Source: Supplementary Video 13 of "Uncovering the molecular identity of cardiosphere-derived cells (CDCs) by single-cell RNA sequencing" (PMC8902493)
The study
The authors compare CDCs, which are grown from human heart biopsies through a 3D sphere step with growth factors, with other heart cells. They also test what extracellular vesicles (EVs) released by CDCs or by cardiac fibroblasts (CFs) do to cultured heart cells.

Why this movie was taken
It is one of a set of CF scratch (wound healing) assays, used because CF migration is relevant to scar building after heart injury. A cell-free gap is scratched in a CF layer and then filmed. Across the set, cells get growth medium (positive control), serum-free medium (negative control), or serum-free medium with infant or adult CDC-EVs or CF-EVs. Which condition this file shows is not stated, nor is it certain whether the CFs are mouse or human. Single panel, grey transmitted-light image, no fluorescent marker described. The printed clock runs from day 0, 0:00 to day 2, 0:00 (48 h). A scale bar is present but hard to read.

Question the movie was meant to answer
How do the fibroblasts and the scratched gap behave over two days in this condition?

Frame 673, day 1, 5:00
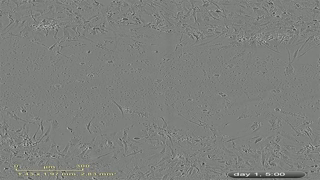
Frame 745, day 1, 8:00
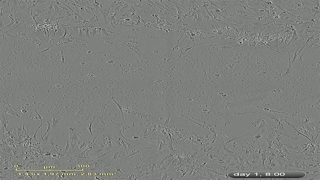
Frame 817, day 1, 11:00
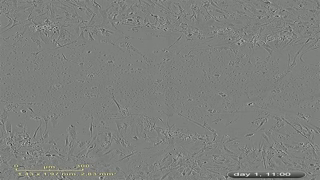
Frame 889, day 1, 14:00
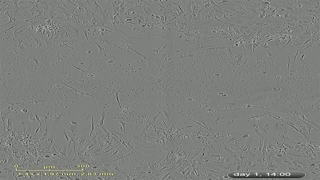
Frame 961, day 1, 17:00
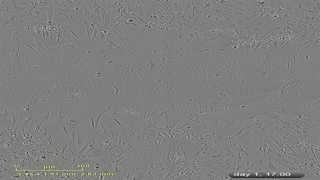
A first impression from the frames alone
The gripped body stays at the end of its carrier for about 19 h and is shuttled both ways, rather than being cleared toward the cell centre. Frames: the body is still for about 27 h, shifts slightly toward an arriving flat cell, then travels roughly 100 µm along the gap ahead of a long thin streak. It keeps its compact form, shows small reversals, and moves back tens of µm along nearly the same line by 48 h. Known: objects bound to a fibroblast's front are usually carried rearward with actin flow [PMC5299216], which explains the first pull but not long residence at one end. Inference: the body may be stuck between cell and substrate, held at a process tip by a balance of protrusion and retraction, or be part of the cell itself (a soma or a revived rounded cell). These alternatives differ sharply, and the notes assume debris.

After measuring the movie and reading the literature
Migrating heart fibroblast hauls a small stuck body
In one event in one movie of scratched human heart fibroblasts, a round cell-sized body that had sat still for 27 hours moved about 24 µm toward an arriving thin cell, then about 180 µm along the gap and partly back, but it can be placed at the thin cell's tip for only part of that time.

In one event (1 body, 1 movie) a round body in the lower half of the scratch is moved both ways next to a thin fibroblast. That it stays at one end of its carrier for about 19 h is not shown. What the body is cannot be tested: there is no nuclear or viability dye.

The movie holds 49 hourly pictures, each repeated, and is squeezed: the paper shows these fields upright with 300 µm bars, giving 4.5 µm per pixel across and 10.9 down.

For 27 h the body stays within a few micrometres; a thin streak comes in from the right at about 26 h. The body shifts 24 µm toward it by 29 h, then travels 179 µm the other way by 42 h, mostly between 31 and 34 h, and returns 73 µm by 48 h, half of it in the last hour. A neighbouring spot stays fixed.

Where does it sit on the carrier? In body-aligned averages a line is on the right only at 30-32 h, so the body is at a tip. None is resolved at 33-36 h. At 37-39 h lines on both sides stand well above random gap positions; at 39-42 and 46-48 h the right side is weak, and 43-45 h fails. Single hours show both lines clearly in only 2 of 12. So tip position is contradicted at 37-39 h and unsettled later. At 45-48 h the body looks broader, so compact form is not kept throughout.

The simplest account is a rounded, perhaps dead, cell gripped and carried by a fibroblast that then extended past it (inference, 0.55). The main rival is the moving cell's own soma (0.22); a tug between two cells (0.12) and true tip-holding (0.08) remain.

By eye, a second body rides by a flat cell in this movie, and one body in V12 stays near a process for about a day: 1 of 5 other movies. Against a general rule, another body here is touched and not carried far by 46 h. Automatic hits in other movies were mostly unviewed and in crowded banks, so no rate is given.

The paper measures only cell-free area at 12 and 24 h and, in what I read and viewed, does not mention this. By file order this is V13, adult CF-EVs; one event says nothing about treatment. Pick-up and carriage by crawling cells is known, as is dragging of dead cells by astrocyte processes. This adds one fibroblast instance of low interest.

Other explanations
1. The body is, or becomes, the moving cell's own soma: about 0.22. For: round, between two lines at h37-39, broader and ring-like at h45-48. Against: 27 h without a process; a separate streak approaches at h26 before it moves. Needs a nuclear dye; not testable.
2. Two cells hold it from opposite sides: about 0.12. For: a separate streak lies to the left at h31-36 before a line meets the body; motion reverses. Against: no second cell body resolved at the contact.
3. Held at one tip for about 19 h, as titled: about 0.08. For: right-only line at h30-32, the V12 case, and lines on both sides are clear in few single hours. Against: the h37-39 block average shows both lines well above the null.
4. Drift, video artefact or passive flow: about 0.03. Against: a neighbouring spot is fixed.

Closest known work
Nearest: PMC6364505 (opened). Crawling Dictyostelium meet still 10-20 µm beads and carry them; mean attachment about 224 min, longest over 360 min; 24 of 44 contacts led to carriage. Same: pick-up on contact, long carriage. Left as new: one instance with a human cardiac fibroblast, a body of unknown nature, and about 20 h.
PMC3312890 (opened): after a scratch, astrocyte processes adhere to dead cells, drag them toward the cell body and engulf them. Differs: non-migrating cells, clear inward clearance.
PMC5299216 (opened): 1 µm beads on a 3T3 lamellipodium move rearward with actin flow. Differs in size and time.
PMC8306806 (opened): review; cardiac myofibroblasts engulf dead cells. No carriage in the passages read.
PMC6342997 (opened): cancer cells travel along fibroblast protrusions and sometimes reverse. The rider is itself motile.

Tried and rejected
Stage drift (neighbouring spot fixed). Landscape scale of 6.2 x 7.9 µm/px, used at first and rejected on the paper's portrait panels. Single-hour ridge scores are noisy and support lines on both sides clearly in only 2 of 12 hours; block averages are the main test, with the visible h30-32 streak as positive control and random gap positions as null. Automatic search for carried bodies gave false hits in banks; no rate claimed. Literature searches 23, 25 and 31 gave little of direct use.

